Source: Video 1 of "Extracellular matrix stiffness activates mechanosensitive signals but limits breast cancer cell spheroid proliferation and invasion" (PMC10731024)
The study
The authors embed pre-formed spheroids of human breast cancer cells in 3D collagen I gels containing fibronectin, stiffen some gels with the sugar ribose (0, 50 or 200 mM; about 0.2, 0.4 and 1.2 kPa), and examine signalling, growth, invasion and the actin cytoskeleton.

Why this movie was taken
It belongs to a set of three live recordings (Videos 1-3) of HCC1954 spheroids expressing LifeAct-GFP, which labels F-actin, in 0, 50 and 200 mM ribose gels. By file order this is probably the unstiffened 0 mM gel, but no label confirms it. Single greyscale panel; brighter means more LifeAct signal. The collagen is not visible as a separate channel. The methods describe spinning disk imaging with a 40x water objective about 24 h after embedding, 25 µm stacks, every 5 min for 30 min; this file has 16 frames, so its interval is uncertain. No clock or scale bar is visible.

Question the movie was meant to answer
How is F-actin arranged in the cells of the spheroid and at its boundary, and does it change over time?

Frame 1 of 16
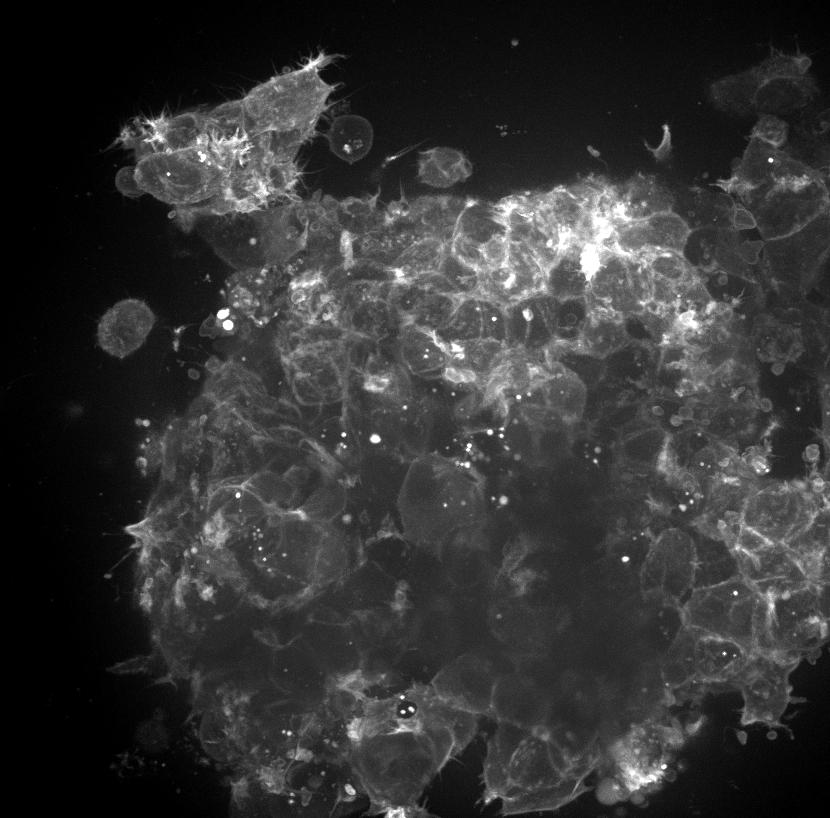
HCC1954 breast cancer cells here form a cohesive spheroid about a day after embedding (per the methods), held together by cell-cell adhesion and facing a collagen-fibronectin gel that is not visible itself. Each cell carries an actin cortex under its membrane, which resists tension and shapes cell borders. In other epithelial cancers, integrins gripping matrix fibres couple to actin bundles and myosin, so gel stiffness can shift the balance between cohesion and protrusion. The recording asks how that actin is organised inside and at the edge, probably in the softest gel, and whether it is remodelled.

LifeAct outlines packed polygonal and rounded cells, so much of the F-actin is cortical or junctional. It is richest in a patch near one margin, where dense, ruffle-like actin overlies the cell outlines; stronger LifeAct expression or overlapping cells could add to this. The dim core need not lack actin, because light is lost with depth and the stack is shallow.

The boundary is uneven: some stretches are smooth, while others bear short spikes. A neighbouring cell cluster bristles with filopodia-like protrusions, and a few rounded cells lie apart. Whether these cells migrated out or were left outside at embedding cannot be told from one frame.

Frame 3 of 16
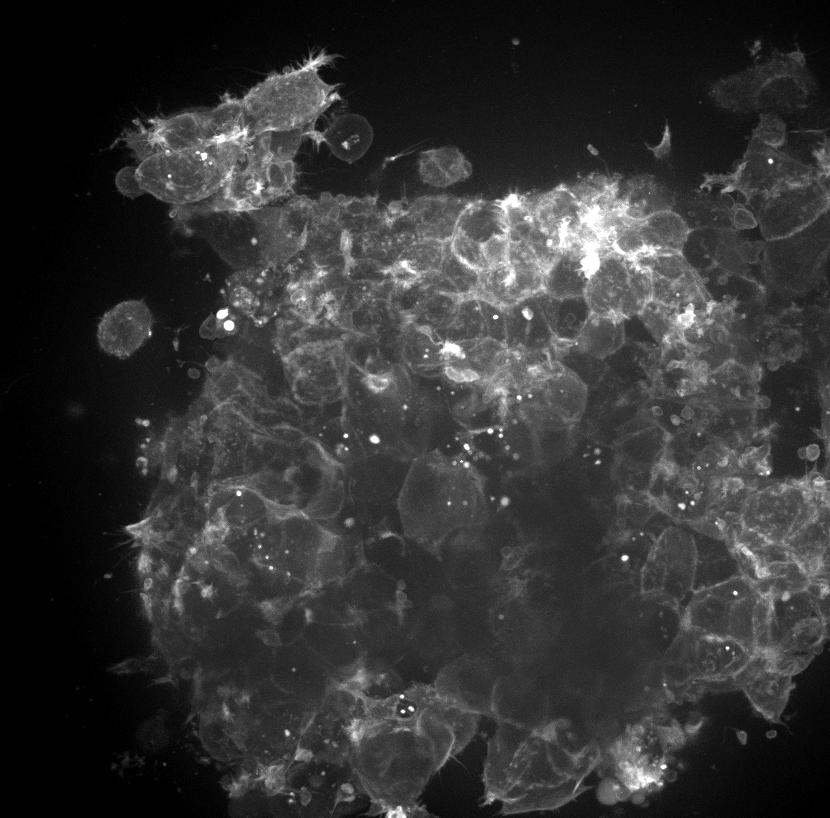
The cells are rebuilding their surface protrusions faster than they change position, so actin turns over at free edges while cell-cell adhesion keeps the packed mass in place. In the neighbouring cluster, the dense spikes across its middle persist at first, then gather into a thicker actin ridge along a cell border that keeps fewer spikes, as if separate bundles were merging or being pulled together. Meanwhile, a cell on its flank, already linked to the adjacent rounded cell by thin filopodia-like strands, enlarges a small, branched actin-rich protrusion until it appears to meet that cell too. A projection cannot prove contact in depth.

Elsewhere, a cell at the spheroid's outer edge exchanges a broad, spiky end for a tapered tip, and cells in the separate group beyond the bright patch extend a ragged protrusion outward. This suggests local rebalancing of actin assembly, probably by Arp2/3 and formins, against disassembly and myosin-driven retraction, none of which is labelled.

Inside, an elongated actin-rich streak shortens into a compact clump, while most cortical outlines persist. The isolated rounded cells hardly move, so protrusive activity has not yet become clear invasion.

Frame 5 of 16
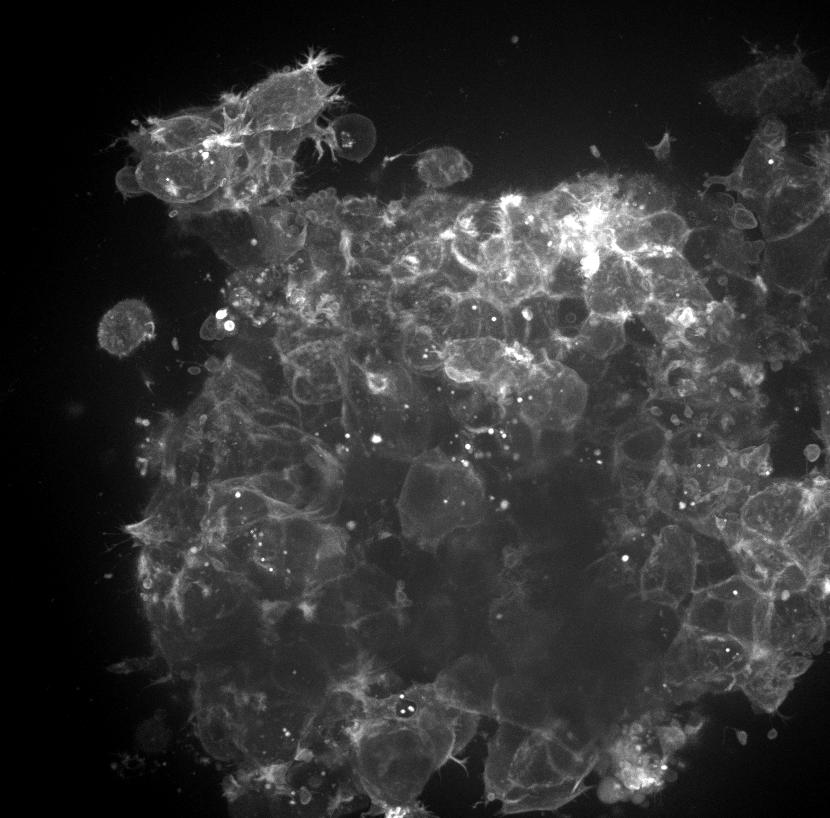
The cells now move their actin from place to place within a nearly stationary mass, as expected if filaments are assembled in one region while they are dismantled in another. Inside the spheroid, the compact actin clump fades at one end of a cell as a new actin-rich patch builds toward its opposite end, leaving the cortical outline clearer. Redistribution of a shared actin pool could explain this, but a cell shifting in depth could look similar.

On the neighbouring cluster's flank, the protrusion first broadens, then splits into several fingers, some pointing away from the rounded cell. Such branching suggests general exploration rather than growth toward that one neighbour. A spiky actin projection also rises where two cluster cells meet.

The isolated rounded cell beside the spheroid makes its first large surface structure, a curved actin ruffle on the side facing the mass, while small actin spots brighten around its cortex. In the separate group beyond the bright patch, the ragged extension thins and pulls back slightly; the faint outermost cell keeps a few filopodia-like processes on its outer edge while its leading tip stays put. Cell bodies barely shift, so these extensions have not produced net invasion.

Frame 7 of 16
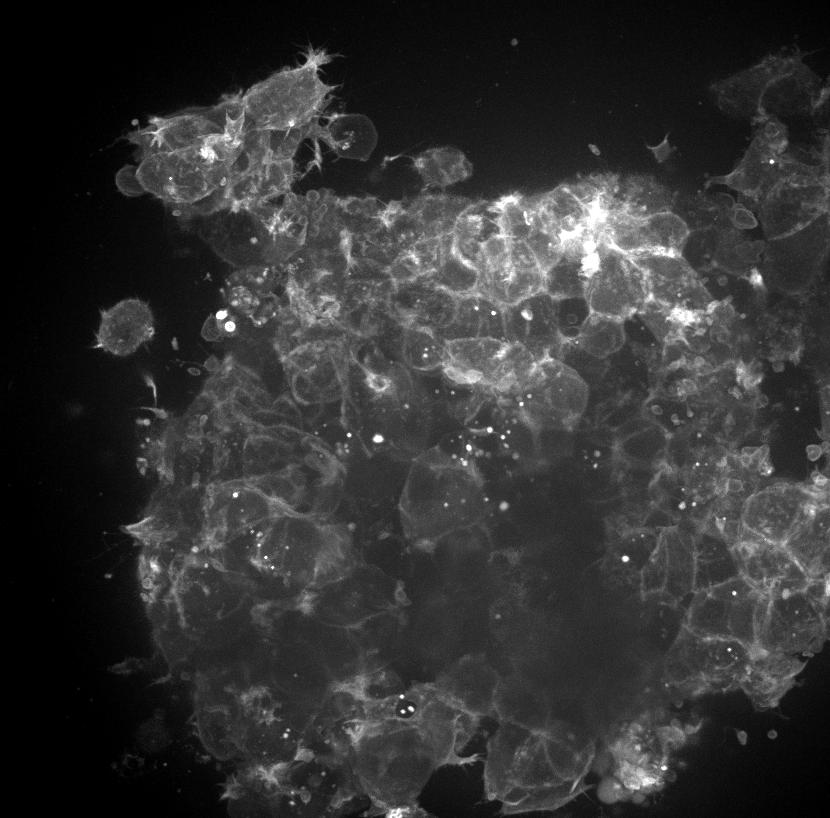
The cells keep re-siting short-lived actin structures, and one contact is now reshaping its target. On the neighbouring cluster's flank, two fingers come to lie along opposite sides of the rounded cell's near half, like a shallow cup, while another points away. That cell's circular outline turns angular, flattened where the upper finger lies along it and along its lower border. Its far edge is not drawn toward the cluster, so squeezing by the flanking fingers, or the cell's own reshaping, fits better than a simple pull.

At the spheroid's corner below this cluster, a dim, previously smooth cell builds a star-like actin patch, probably a ruffle or a tuft of bundles on its surface. Inside, the patch that had formed at the cell's opposite end breaks up and largely fades, so the earlier redistribution did not set a lasting polarity.

At the opposite margin, a forked protrusion swings sideways across the gap toward the adjacent cell. The isolated rounded cell keeps its ruffle on the side facing the mass and gains short spikes elsewhere on its cortex. At the spheroid's margin just below that cell, a faint wisp grows into two thin actin-rich arms. Junctional outlines mostly persist, so remodelling still outpaces migration.

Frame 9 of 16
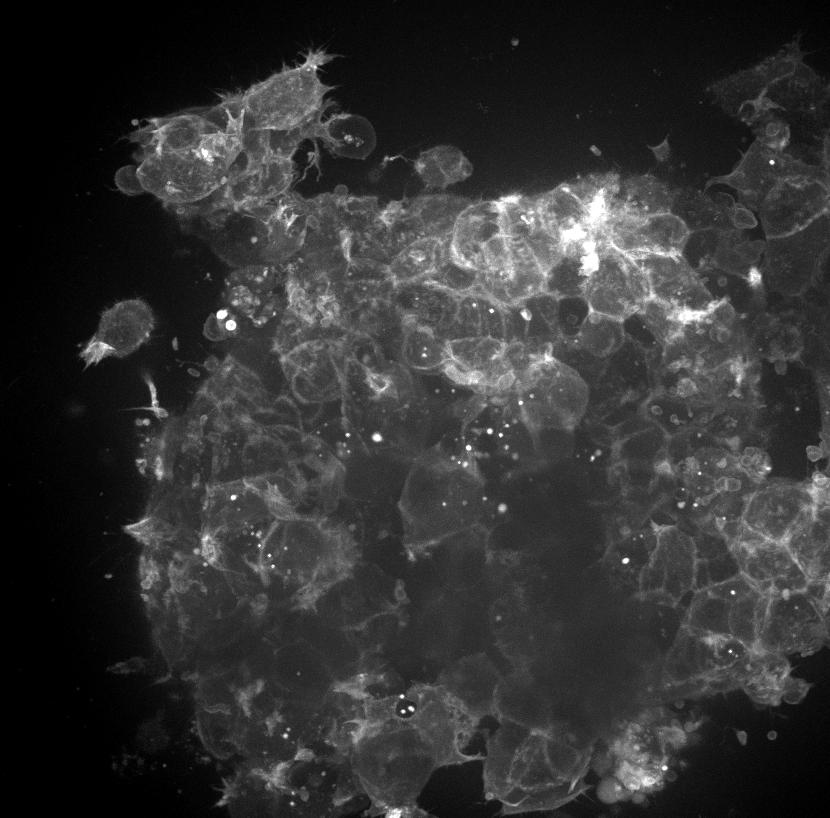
The isolated cell beside the spheroid has broken its symmetry, and in the opposite direction to its earlier ruffle. The ruffle facing the mass dwindles and most of the short spikes give way to one actin-rich projection on the far side, which then broadens into a fan of bundles pointing away from the mass, while the round body becomes pear-shaped. Local Rac or Cdc42 activity probably drives this assembly, with adhesion to collagen perhaps stabilising it; neither is visible. The cell's rear has not advanced, so this is polarisation rather than completed migration.

On the neighbouring cluster's flank, the fingers over the rounded cell merge into a broader bridge while the free ones thin and curl. That cell does not return to its first round shape: it stays roughly a tenth narrower across than before the fingers flanked it, with its far edge slightly farther from the cluster. The contact therefore may hold it in shape rather than tug it briefly, though its own reshaping is possible.

The star-like patch in the corner cell resolves into fewer spikes near its border, and inside the mass new actin tufts appear at cell edges. At the opposite margin, the protrusion now seems to span the gap. The packed cells still hold their positions.

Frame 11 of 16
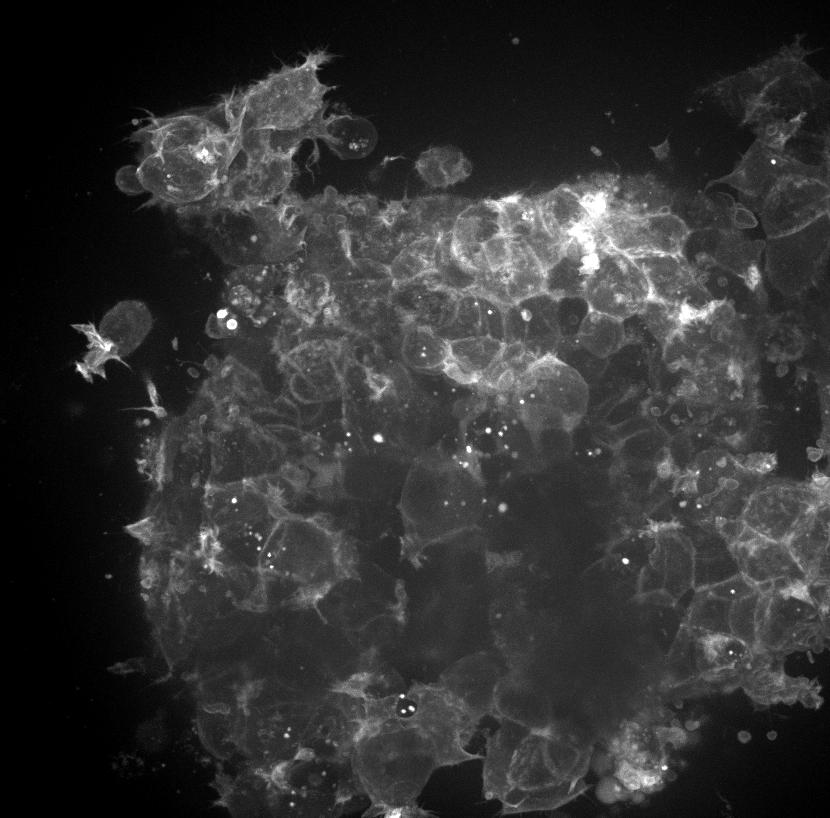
The isolated cell turns its single leading fan into several competing fronts. Its protrusion first splits into two arms, one back along the cell's border and one outward, then becomes a ragged, multi-lobed structure joined to the body by an actin-rich neck. Meanwhile the body loses most of its short spikes and its cortex dims, suggesting that actin assembly is now concentrated at the front. The polarity has therefore lasted, but its direction is still being explored. The body stays in place, so the front probably lacks enough adhesion or contractile pull to move it; lobes may be testing collagen fibres, which are not visible.

The spheroid's far lower margin also becomes more active: a rounded cell end is replaced by a ruffled extension pushing outward. In the neighbouring cluster, one cell gains curved actin bundles across its surface and spikes along its free side, while the bridge to the rounded cell persists. Junctional outlines and the actin-rich patch hold, so cohesion coexists with vigorous protrusion at free edges.

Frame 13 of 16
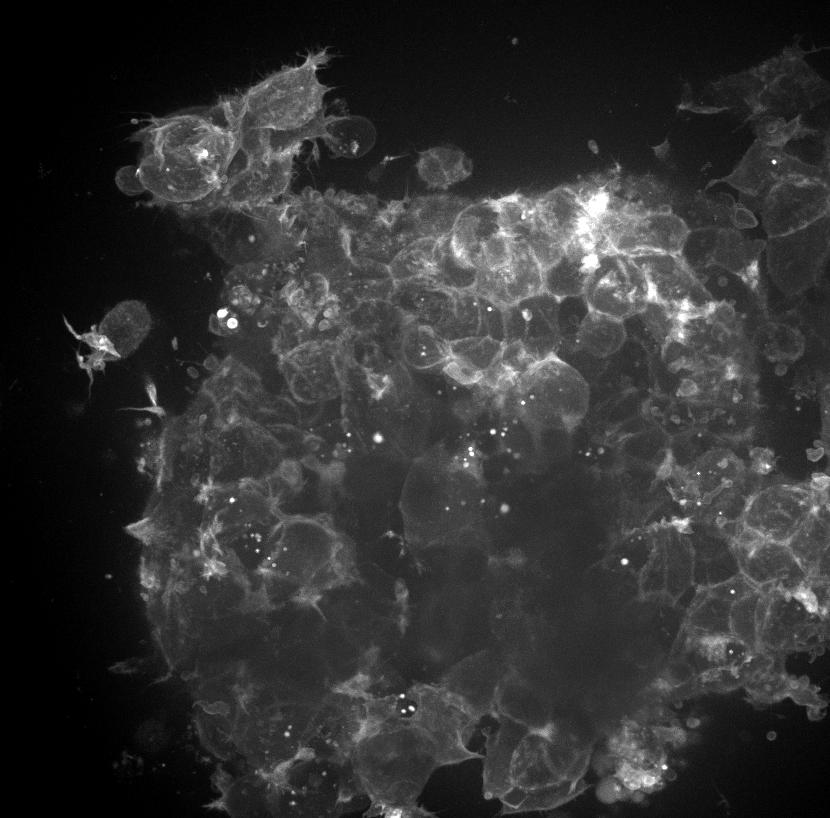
The isolated cell is pruning its many-lobed front into a few long, thin arms: fingers first stretch outward, then one arm lengthens away from the spheroid while another, finer at its tip, runs along the margin. Filament bundling with loss of the intervening branched network could produce this, and bundled arms may probe collagen over a longer range. The rear of the body stays put, so protrusion still is not matched by translocation.

In the separate group, the faint outermost cell does gain ground at its front. Its ragged edge advances and actin gathers into a narrow, brighter arm, whose tip moves outward by about 0.4 of the isolated cell's diameter. The arm could be newly anchored at its tip, though no adhesion marker shows this.

Beside these cells, the spheroid's gap-facing ruffle does the reverse, collapsing from a broad spiky sheet into a compact knob. Within the nearby packed cells, an actin patch intensifies at a cell border, and beneath the bright patch a cell's internal tufts sharpen into larger clumps inside a clearer rounded outline. Most junctional outlines hold, so remodelling remains local.

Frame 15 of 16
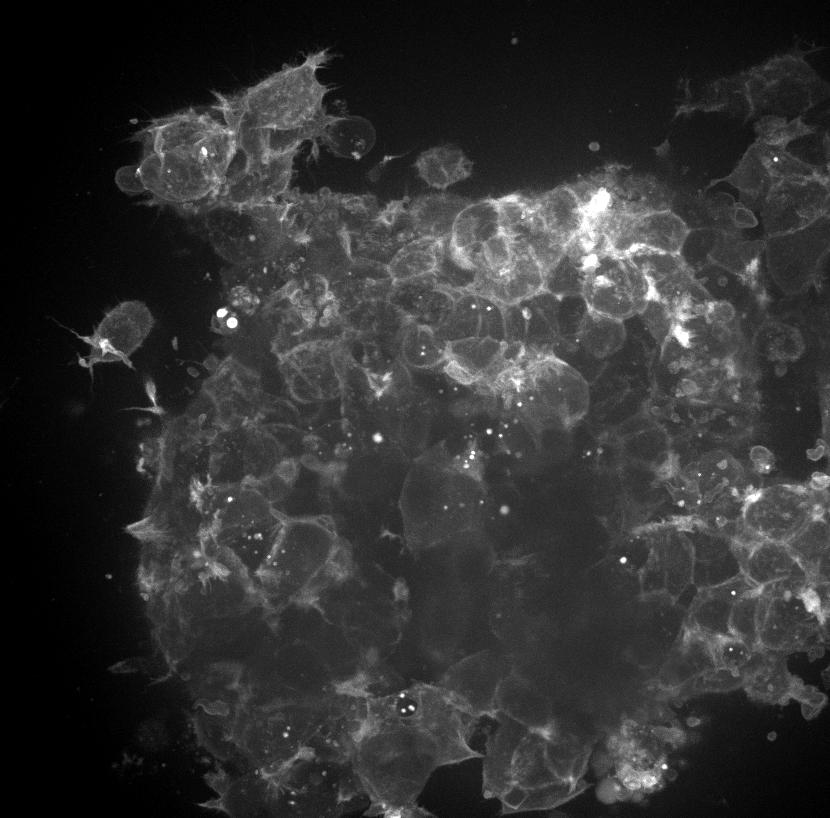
The isolated cell is now drawing in its exploratory front. Its outward fingers collapse into a compact actin-rich knot close to the body, leaving a few thin arms, one still reaching far from the spheroid. Between the remaining arms, a thin sheet with a smooth, concave actin edge now shows just beyond the cell's original outline. The front therefore keeps a small part of its gain while the rear does not follow. The curved edge suggests tension between two held points, and the collapsing fingers could reflect weak adhesions letting go under myosin pull, as described for fibroblasts in pliable collagen (PMC4643399), or simple disassembly. The longest arms could be adherent filopodia or retraction fibres.

In the separate group, the faint outermost cell's narrow arm dims and frays, but its tip does not retreat, and a fine strand now runs from it toward a small actin-rich body nearby. A held tip fits anchoring, though it does not prove it.

Within the packed mass, actin is reorganised along cell edges. Near the gap-facing side, a short patch lengthens into a spiky ridge along a cell border, while beneath the bright patch a broad patch condenses into a compact clump. Toward the opposite side, one cell's border sharpens into a continuous band, consistent with cortical or junctional reinforcement, though a shift in depth could contribute. The neighbouring cluster loses some curved surface bundles, but cell positions hold.

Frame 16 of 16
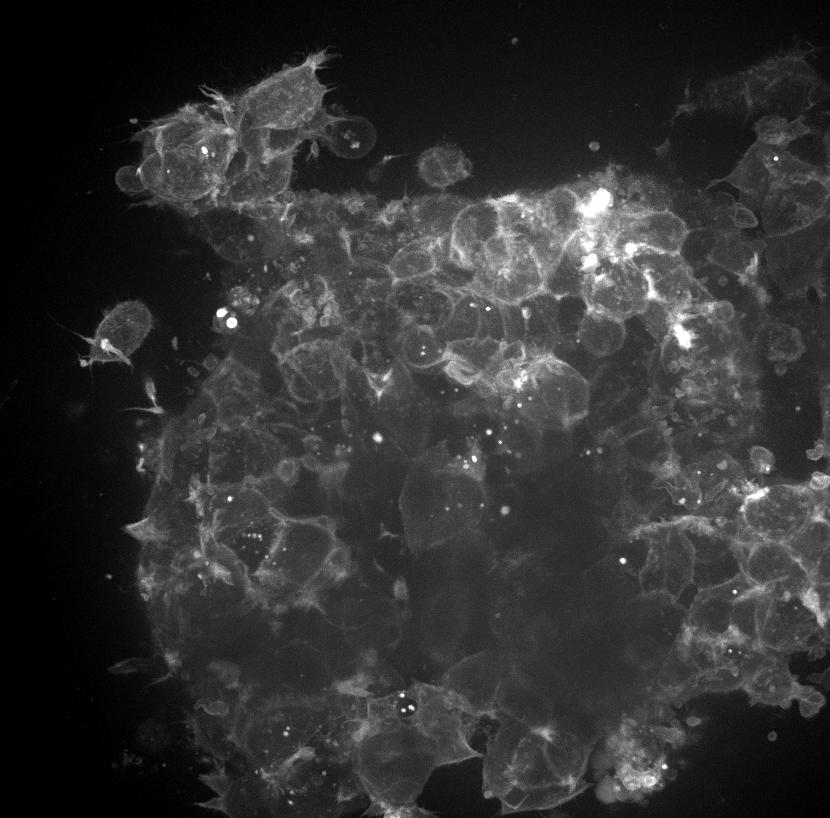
The cells end the recording still remodelling actin locally, without rearranging the spheroid. In the bright patch, part of a streak along a cell border gathers into a compact focus while the rest of the border stays marked. In the rounded cell just below, an internal actin clump loosens into smaller strands, and beside the large dome-shaped cell deeper in the mass a fibrous surface patch draws together into bright foci. Local contraction or filament disassembly could do this, though shifts in depth could also change what is seen.

The isolated cell continues to withdraw: its actin knot rounds up at one end and its fine arms thin, while the body and the small sheet at its front stay put. In the separate group, the outermost cell's advanced tip also holds. In the neighbouring cluster, the spiky projection where two cells meet becomes more prominent.

Over the movie, persistent cortical and junctional actin accompanies short-lived protrusions, mostly at free edges. These cells explore repeatedly; a few fronts keep some of their advance, but no cell body is seen to leave the mass. This recording alone cannot show whether gel stiffness sets that balance.

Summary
HCC1954 cells combine two actin systems here. Cortical and junctional F-actin outlines the packed cells, while short-lived protrusions, mostly at free edges, are built and dismantled within a few frames. The interval is uncertain, so I give frame numbers.

At frame 1 actin is richest in a ruffle-like patch near one margin, and the neighbouring cluster is densely spiked. Its middle spikes condense into a border ridge by frame 3 and fade over the movie. A flank cell sends several fingers toward a rounded neighbour by frame 5; two flank it by frame 7, and by frame 9 they form a bridge that persists to frame 16. The isolated cell is round at frame 1 and first ruffles toward the spheroid (frames 3–8). It then polarises the opposite way with a fan by frame 9, branches it by frame 11, thins it into long arms by frame 13 and has largely withdrawn them by frame 16. Its rear hardly moves, but a small sheet remains at its front. The faint outermost cell of the separate group pushes its tip out by about 0.7 of the isolated cell's diameter between frames 9 and 14 and holds it to frame 16. Inside the mass, actin patches come and go, and the bright patch condenses into compact foci by the end.

Probably Rho-family signalling, actin assembly and myosin set this turnover, but none was labelled. Cohesion persists: the packed cells shift by only a few hundredths of a cell diameter, and I see no cell body leave the mass.

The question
The movie answers partly. F-actin forms cell outlines throughout the visible spheroid (all frames), with dense patches near the margin and inside. The boundary is mixed: smooth stretches alternate with spikes, ruffles and fingers, and I see no continuous actin cable around the whole mass. The arrangement does change: protrusions appear and retract (frames 5, 9, 13, 16), and a border inside the gap-facing side gains a long actin ridge between frames 9 and 16, while most cell positions hold.

The dim core, projection and shifts in depth limit what can be said about the interior. In the two companion recordings, one spheroid (Video 2) is irregular with multicellular extensions, and the other (Video 3) is compact with mostly short spikes. None carries a gel label, so single spheroids cannot show any effect of stiffness.

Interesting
The finger-derived bridge from the cluster to the dim rounded cell (frames 5–16) outlasts most protrusions. Its two arms flank that cell, which stays about a tenth narrower, while its far edge is not pulled in. It could be a new adhesion, or an early attempt to engulf a dying cell; uptake by cancer cells acting as non-professional phagocytes is known (PMC6695441). I am fairly sure it persists, but unsure of contact. Two-colour membrane labels, E-cadherin and annexin V, imaged in 3D, would test this.

The spheroid's far lower margin changes from a spiky foot (frame 1) to a rounded end (frame 9), a ruffled extension (frame 11) and then rounded lobes (frame 16). This could be switching between actin-driven protrusion and blebbing. My confidence is moderate for the shapes and low for the mechanism. Faster imaging with a membrane marker, plus Arp2/3 or myosin inhibition, would help.

Small actin-rich bodies without an obvious cell body lie outside the mass. A branched one beside the margin is absent at frame 4, grows between frames 5 and 9, persists to frame 13 and then dims. Growth in place favours the protrusion of a dim cell at another depth over an inert cell fragment, though something entering the imaged depth could look similar. Nuclear and membrane labels in deeper stacks would decide.

